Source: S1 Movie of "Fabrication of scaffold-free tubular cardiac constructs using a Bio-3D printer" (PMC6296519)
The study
The authors mix human iPSC-derived cardiomyocytes (iCells), endothelial cells (HUVECs) and dermal fibroblasts (NHDFs) into spheroids. A Bio-3D printer skewers the spheroids on a needle array in a tubular design, without scaffold. The tissue is cultured on the needles for 7 days, then removed and cultured on a plastic catheter.

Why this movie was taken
To record the printed construct (50:25:25 iCells/HUVECs/NHDFs) before and just after removal from the needle array. Plain colour video with no fluorescent marker; the caption mentions no electrical stimulation. The opening view appears to look along the needles at the square array with a round central opening. A later view, labelled "Just after removing from needle array", shows the construct from the side on a clear tube, probably the catheter, with ruler-like marks below. Removal was on day 7 after printing; the exact day of the first view is unsure. No clock, playback speed or scale bar is given, and the ruler spacing is not stated.

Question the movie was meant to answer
What does the construct look like and do, if anything, on the needle array and just after removal?

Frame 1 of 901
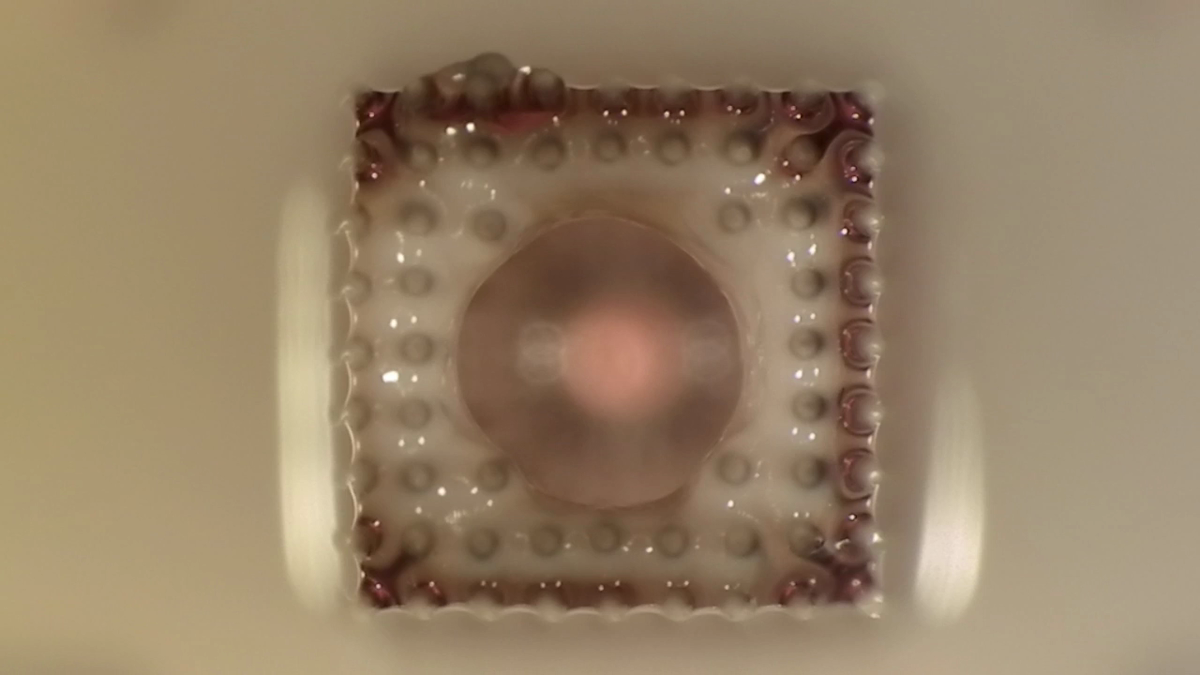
The construct is a cardiac tube made only of cells and the matrix they secrete. Its iPSC-derived cardiomyocytes supply the contractile force; in engineered heart tissue generally, they beat spontaneously, with gap junctions carrying each action potential from cell to cell and the calcium it releases driving the sarcomeres. Dermal fibroblasts probably bind the spheroids together with collagen and fibronectin, while the HUVECs may form vessel-like networks, though unlabelled video cannot distinguish the three cell types.

After printing, neighbouring spheroids normally adhere, exchange cells and fuse, while the needles hold them in place against the tissue's own compaction. The movie asks whether this wall has become one tissue, whether it beats without pacing, and how it behaves once the needles no longer restrain it.

Here the wall already looks largely fused: pale material runs continuously between the needles around a central opening, with no clear outlines of individual spheroids. The opening's smooth, round rim, despite the square needle grid, fits a cohesive tissue pulling its inner margin taut, although a film of medium could also round that edge. Medium appears to cling among the outer needles. A single frame cannot show whether the cardiomyocytes are beating, or beating together; that needs repeated wall motion against the fixed needles.

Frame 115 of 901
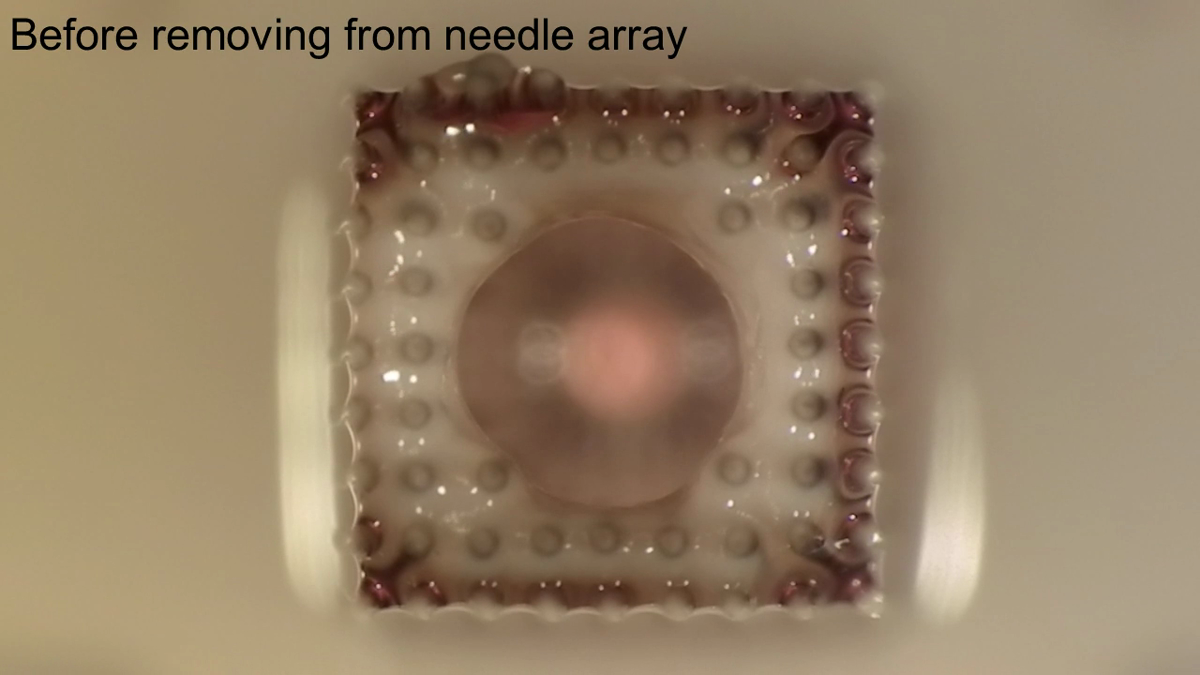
The cardiomyocytes are very likely already beating without pacing while the construct is still on the needles. The wall deforms three times in this interval, near frames 25, 67 and 109, and returns to the same resting shape each time; the current frame catches it relaxing from the third. Reflections between the needles stretch and multiply during each deflection, and the rim of the opening and the outer row along one side are drawn inward at the same moment. A trembling film of medium would not do that so consistently, and slow drying or remodelling would not reverse.

Each deflection rises in about 5 frames and falls in about 8, the usual order of quick contraction and slower relaxation, so the stretched pattern is the contracted wall and the compact one is rest. All sides of the wall deform in every beat, which suggests contraction is shared across the fused tissue but does not prove electrical coupling. The opening narrows by less than half a percent of its diameter, probably because the needles hold the wall nearly isometric, so the cells develop tension with little shortening.

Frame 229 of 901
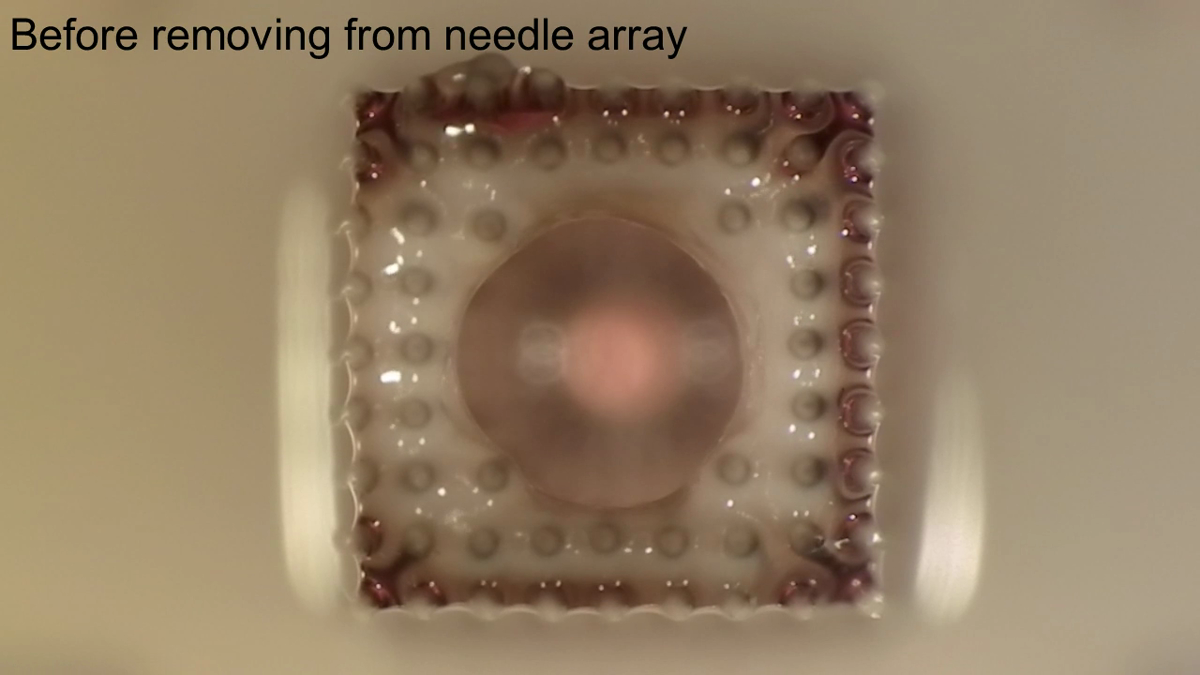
The cardiomyocytes beat steadily without pacing. The last contraction finishes relaxing, two complete beats follow near frames 151 and 193, and the current frame catches a third one rising. Successive beats start 41 to 43 frames apart, so one pacemaking region probably sets the timing; iPSC-derived cardiomyocytes are generally immature enough to depolarise spontaneously. If this clip plays at the speed of the study's companion film, where 2 Hz stimuli fall 15 frames apart, that is about 43 beats per minute.

Each beat takes nearly the same form, and the wall stays deflected for about a third of the cycle and at rest for the remainder. All sides of the wall are engaged in every beat, which suggests that the fused spheroids contract together, probably because gap junctions pass the action potential between them. Mechanical pulling by one active region could also move its neighbour, so electrical coupling remains unproven.

The rim of the central opening moves only slightly and recovers fully, still consistent with nearly isometric contraction, and the wall shows no lasting compaction.

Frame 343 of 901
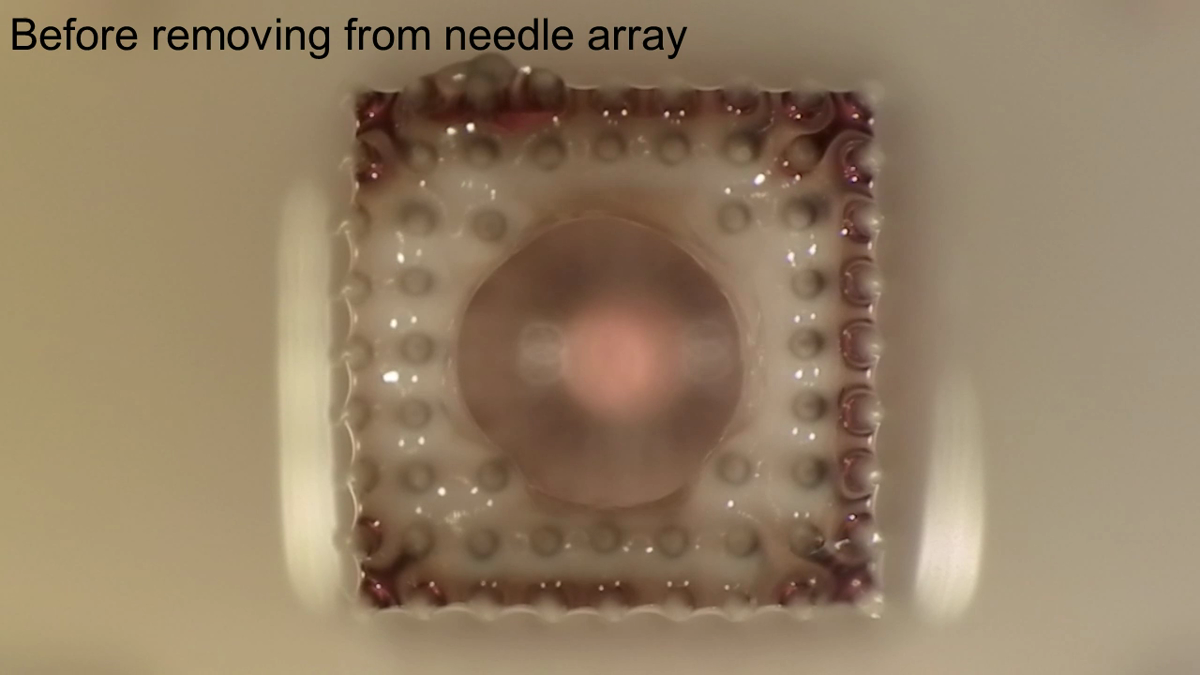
The cardiomyocytes keep the same unpaced rhythm without a pause. The beat that was rising peaks near frame 235, two more follow near frames 277 and 319, and the wall is back at rest in the current frame. Starts remain about 42 frames apart and the deflections keep the same size, so neither excitation nor contraction shows any sign of failing.

The wall spends most of each cycle at rest, as expected of heart muscle beating slowly: calcium must be pumped back and the membrane must depolarise again before the next beat. Each contraction again deforms the whole wall, including the adjoining corner where the reflections change most, and releases to the same resting pattern.

The opening's rim tightens slightly with each beat but shows no lasting narrowing, so the needles still hold the tissue at nearly fixed length.

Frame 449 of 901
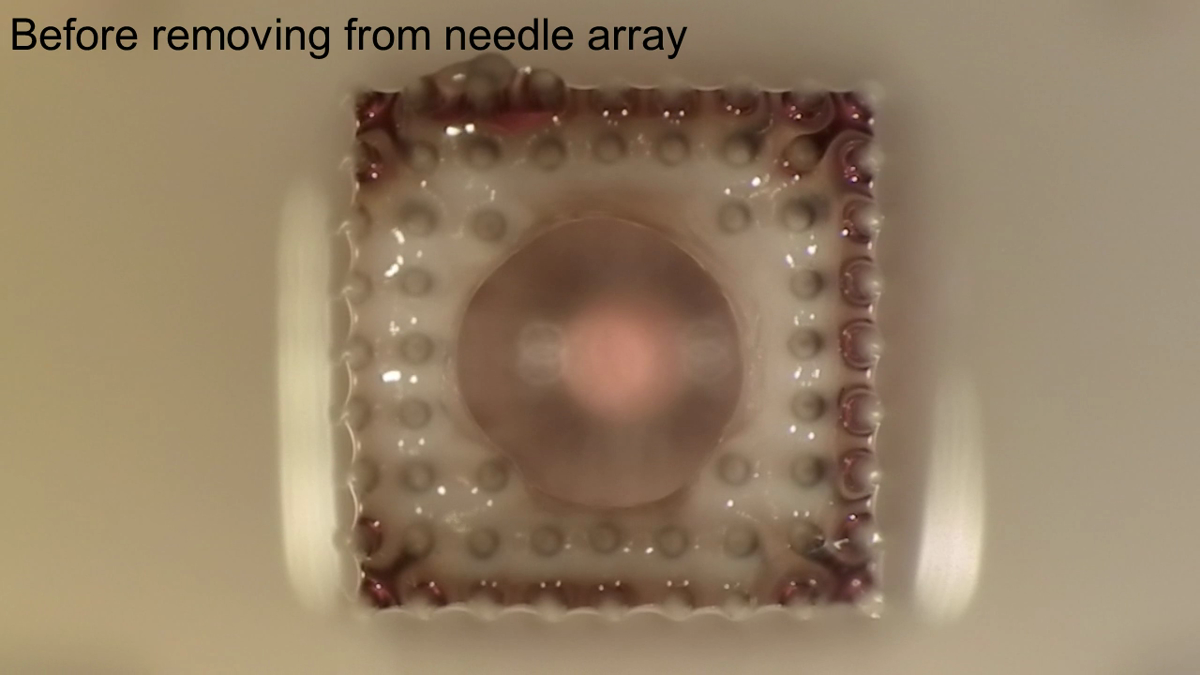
The cardiomyocytes go on beating without pacing, with no change in rhythm or strength. Three more contractions peak near frames 361, 403 and 443, and the current frame catches the third relaxing. Their starts are 41 to 43 frames apart, as before, and the pattern taken by the wall is nearly the same each time, set by where muscle pulls against the needles.

All sides of the wall deform in each beat, although the reflections change most along one side and at the far corner. This favours a beat shared across the fused spheroids, probably through gap junctions, although mechanical pulling could still contribute. The reflections on one side begin to move about two frames before those on the other sides in every beat. That could mean excitation starts there, but a glossier surface would also betray movement sooner, so the order of activation is unproven.

The opening's rim tightens by less than half a percent, so the needles still hold shortening to very little, and nothing suggests fatigue before removal.

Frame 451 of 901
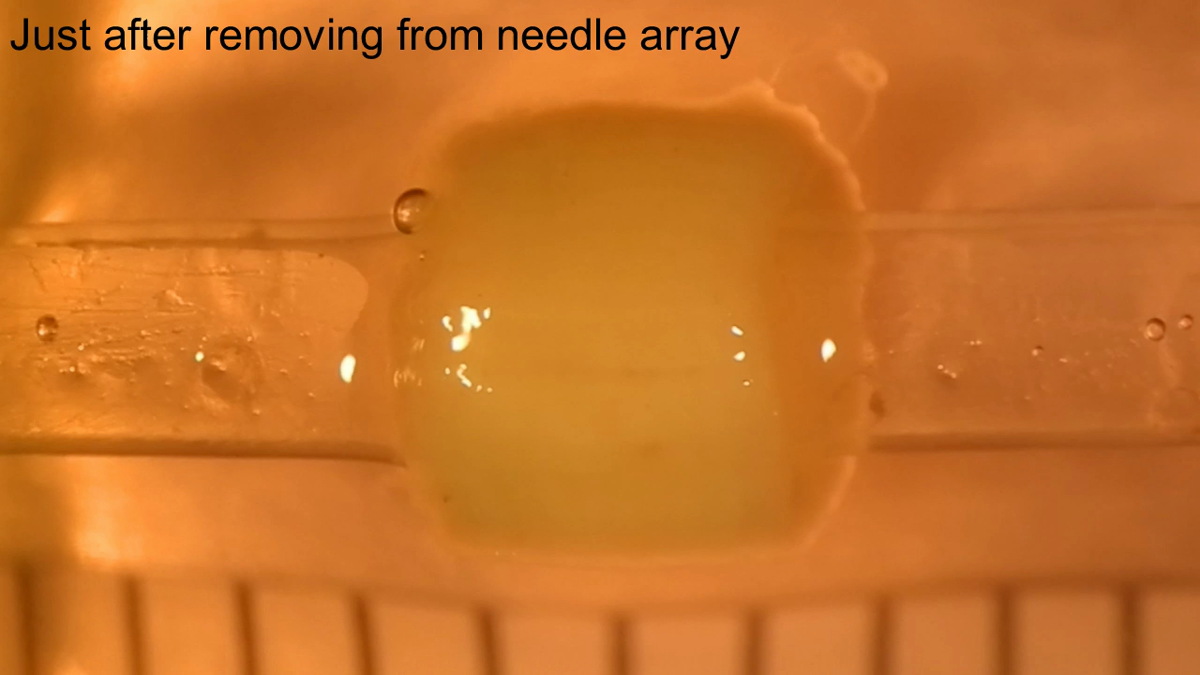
Freed from the needles, the construct holds itself together as a single tube, so cell adhesion and secreted matrix now carry the load the array once shared. This is a cut to a later side view, not continuous movement. The tissue sits around the clear tube, probably the catheter, as a thick, nearly continuous sleeve without visible spheroid boundaries or gaps, which strengthens the earlier reading of fusion. Fibroblast collagen and fibronectin probably supply much of that strength.

Faint lines along the sleeve could be needle tracks or surface folds. One end has a ragged, translucent margin through which the tube's edge shows; this may be thinner or handling-damaged tissue, or partly a film of medium.

Without the needles, residual tension in fibroblasts and cardiomyocytes can shorten or round the wall, and beats can become more visible. The different view prevents measuring any immediate recoil, and one frame cannot show whether beating survived removal.

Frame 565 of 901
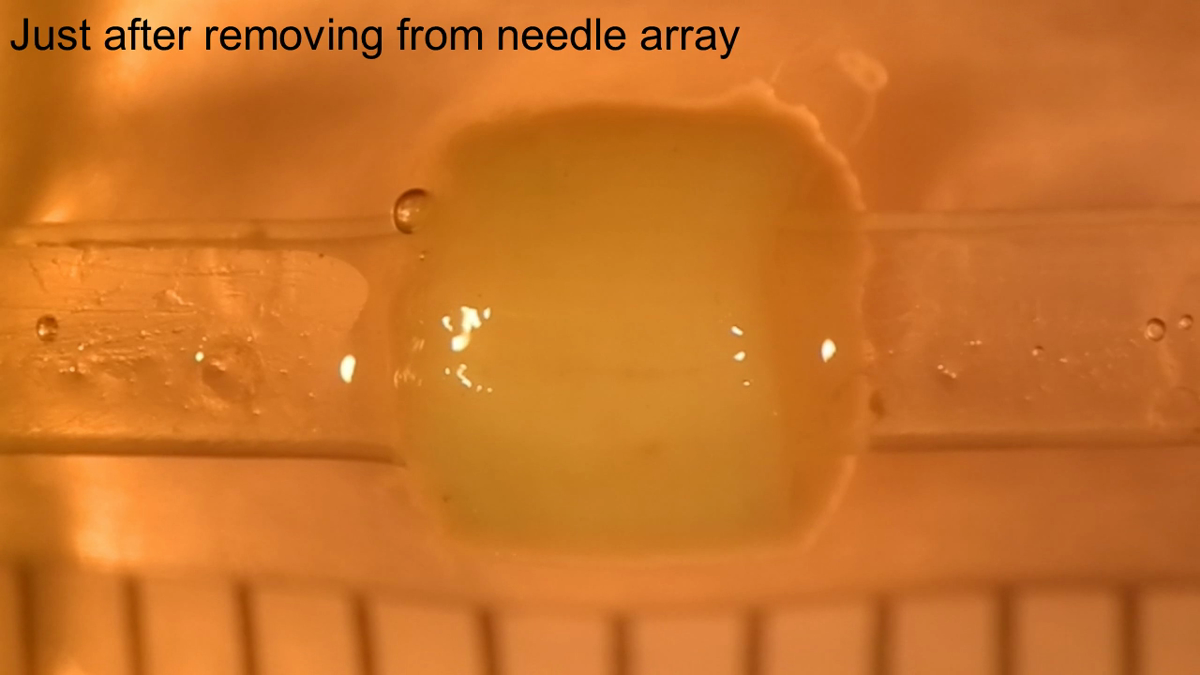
The cardiomyocytes have kept beating without pacing after removal, which answers the question left open at the cut; closely similar printed tubes also beat when taken off the needles (PMC8811174). The wet surface of the sleeve switches from a few broad reflections to many scattered ones three times, near frames 471, 507 and 547, and recovers each time. The catheter stays still while the ragged end of the sleeve is drawn slightly toward its middle and the lower outline pulls in. The scattered pattern is therefore very likely the contracted wall, its surface finely puckered by sarcomere shortening. The bubble beside the tissue and the nearby surface of the medium move in time with the beats, probably pushed by the tissue.

Both ends of the sleeve change within about two frames of each other. This favours a beat shared along the tube, probably through gap junctions, though mechanical pulling could contribute. Beats here start 36 and 41 frames apart, a little quicker and less even than on the needles if both clips play at one speed. Handling, temperature or release from load could each alter the pacemaker.

The outline moves by only about 0.2% of the sleeve's width, perhaps because the thick wall and the catheter inside it limit shortening. It shows no lasting compaction; remodelling by fibroblasts generally takes hours to days.

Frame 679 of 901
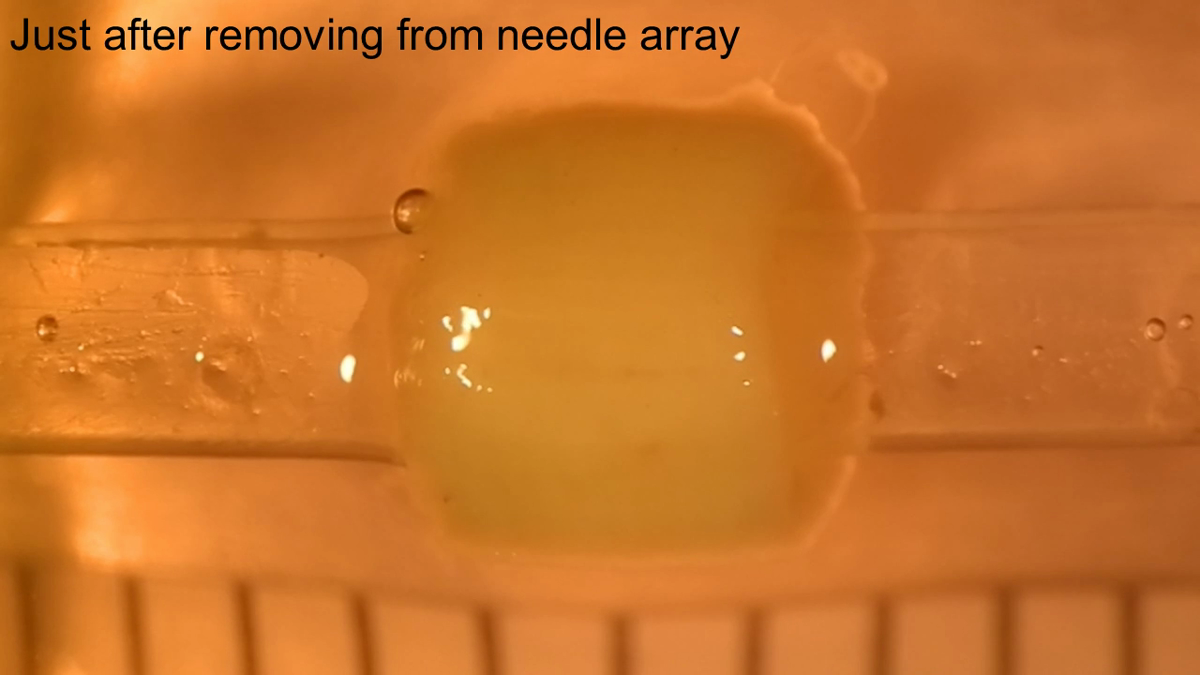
The cardiomyocytes keep up an unpaced beat on the catheter. The sleeve contracts three more times, near frames 581, 617 and 657, and is at rest in the current frame. The beats are similar in strength, but their starts are 35 to 40 frames apart, so the rhythm is sustained with small beat-to-beat variation rather than clockwork. That unevenness is real timing in the tissue, and a short looped clip would not produce it. Spontaneous pacemaking generally varies a little, because each beat waits for a drifting membrane and calcium cycle to reach threshold.

Both ends of the sleeve again change almost together. One dominant pacemaking region probably leads the fused tissue: iPSC-derived cardiomyocytes are generally immature enough to depolarise spontaneously, and the fastest group can entrain its neighbours through gap junctions. Mechanical pulling remains an alternative.

The outline and the ragged end return unchanged after each excursion, so the wall recoils elastically, with no visible tearing, slippage or net compaction. Fibroblast matrix probably contributes to that recoil.

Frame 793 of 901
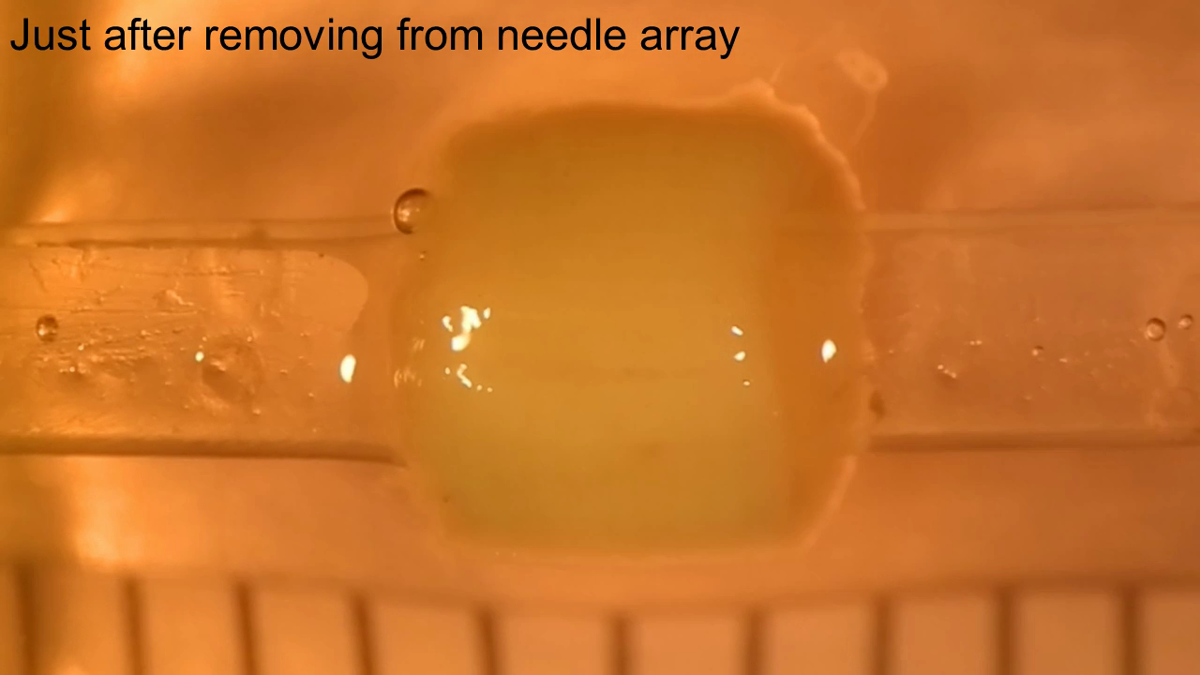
The cardiomyocytes go on beating without pacing, with no visible weakening. The sleeve contracts three times, near frames 695, 733 and 769, takes almost the same scattered pattern each time, and is at rest in the current frame. Starts are 37 to 38 frames apart, a little more even than before. Repeated recovery implies that the cells can still clear calcium and relax between beats, so removal has not visibly impaired them over this short clip.

The location of the motion adds something. Fine reflections appear toward the middle of the sleeve from both ends together, so the wall's surface is changing shape along much of its length. The bubble, the reflection on the medium beside the tissue and the one at the sleeve's extreme margin also shift with each beat. Because the catheter does not move, this liquid is probably being driven by the tissue, although it means that a moving film contributes to what the reflections show.

At the ragged end the margin's reflection has begun a slow creep of less than a pixel, while the main outline holds. Medium draining or drying there is more likely than compaction.

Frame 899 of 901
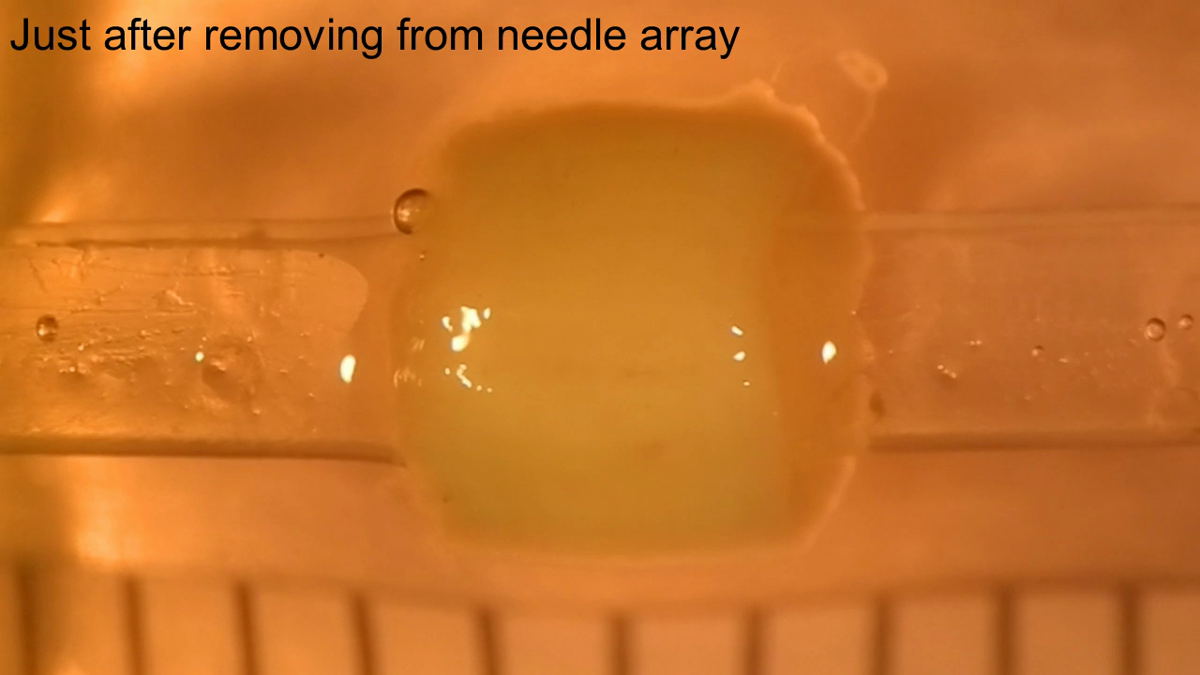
The cardiomyocytes still contract and relax without pacing as the movie ends. Three more beats peak near frames 811, 845 and 883, starting 35 to 40 frames apart, and the sleeve is back at rest in the current frame. Contraction is as strong as at the start of this view, and both ends of the sleeve still change together. The catheter stays put, so the tissue wall is still the best source of the motion.

The creep at the ragged margin continues through these beats without reversing. Its one-way course, with the uneven beat spacing, shows a continuous recording rather than a loop. Medium draining from that end is the likely cause, since the sleeve's outline shows no matching shrinkage.

Taken together, the movie shows a fused wall that beats rhythmically on the needles and again after removal, while holding its tubular shape. Its small excursions probably reflect immature myocytes diluted by non-muscle cells, plus a stiff matrix and the restraint of needles or catheter. Force, conduction and HUVEC networks remain untested here.

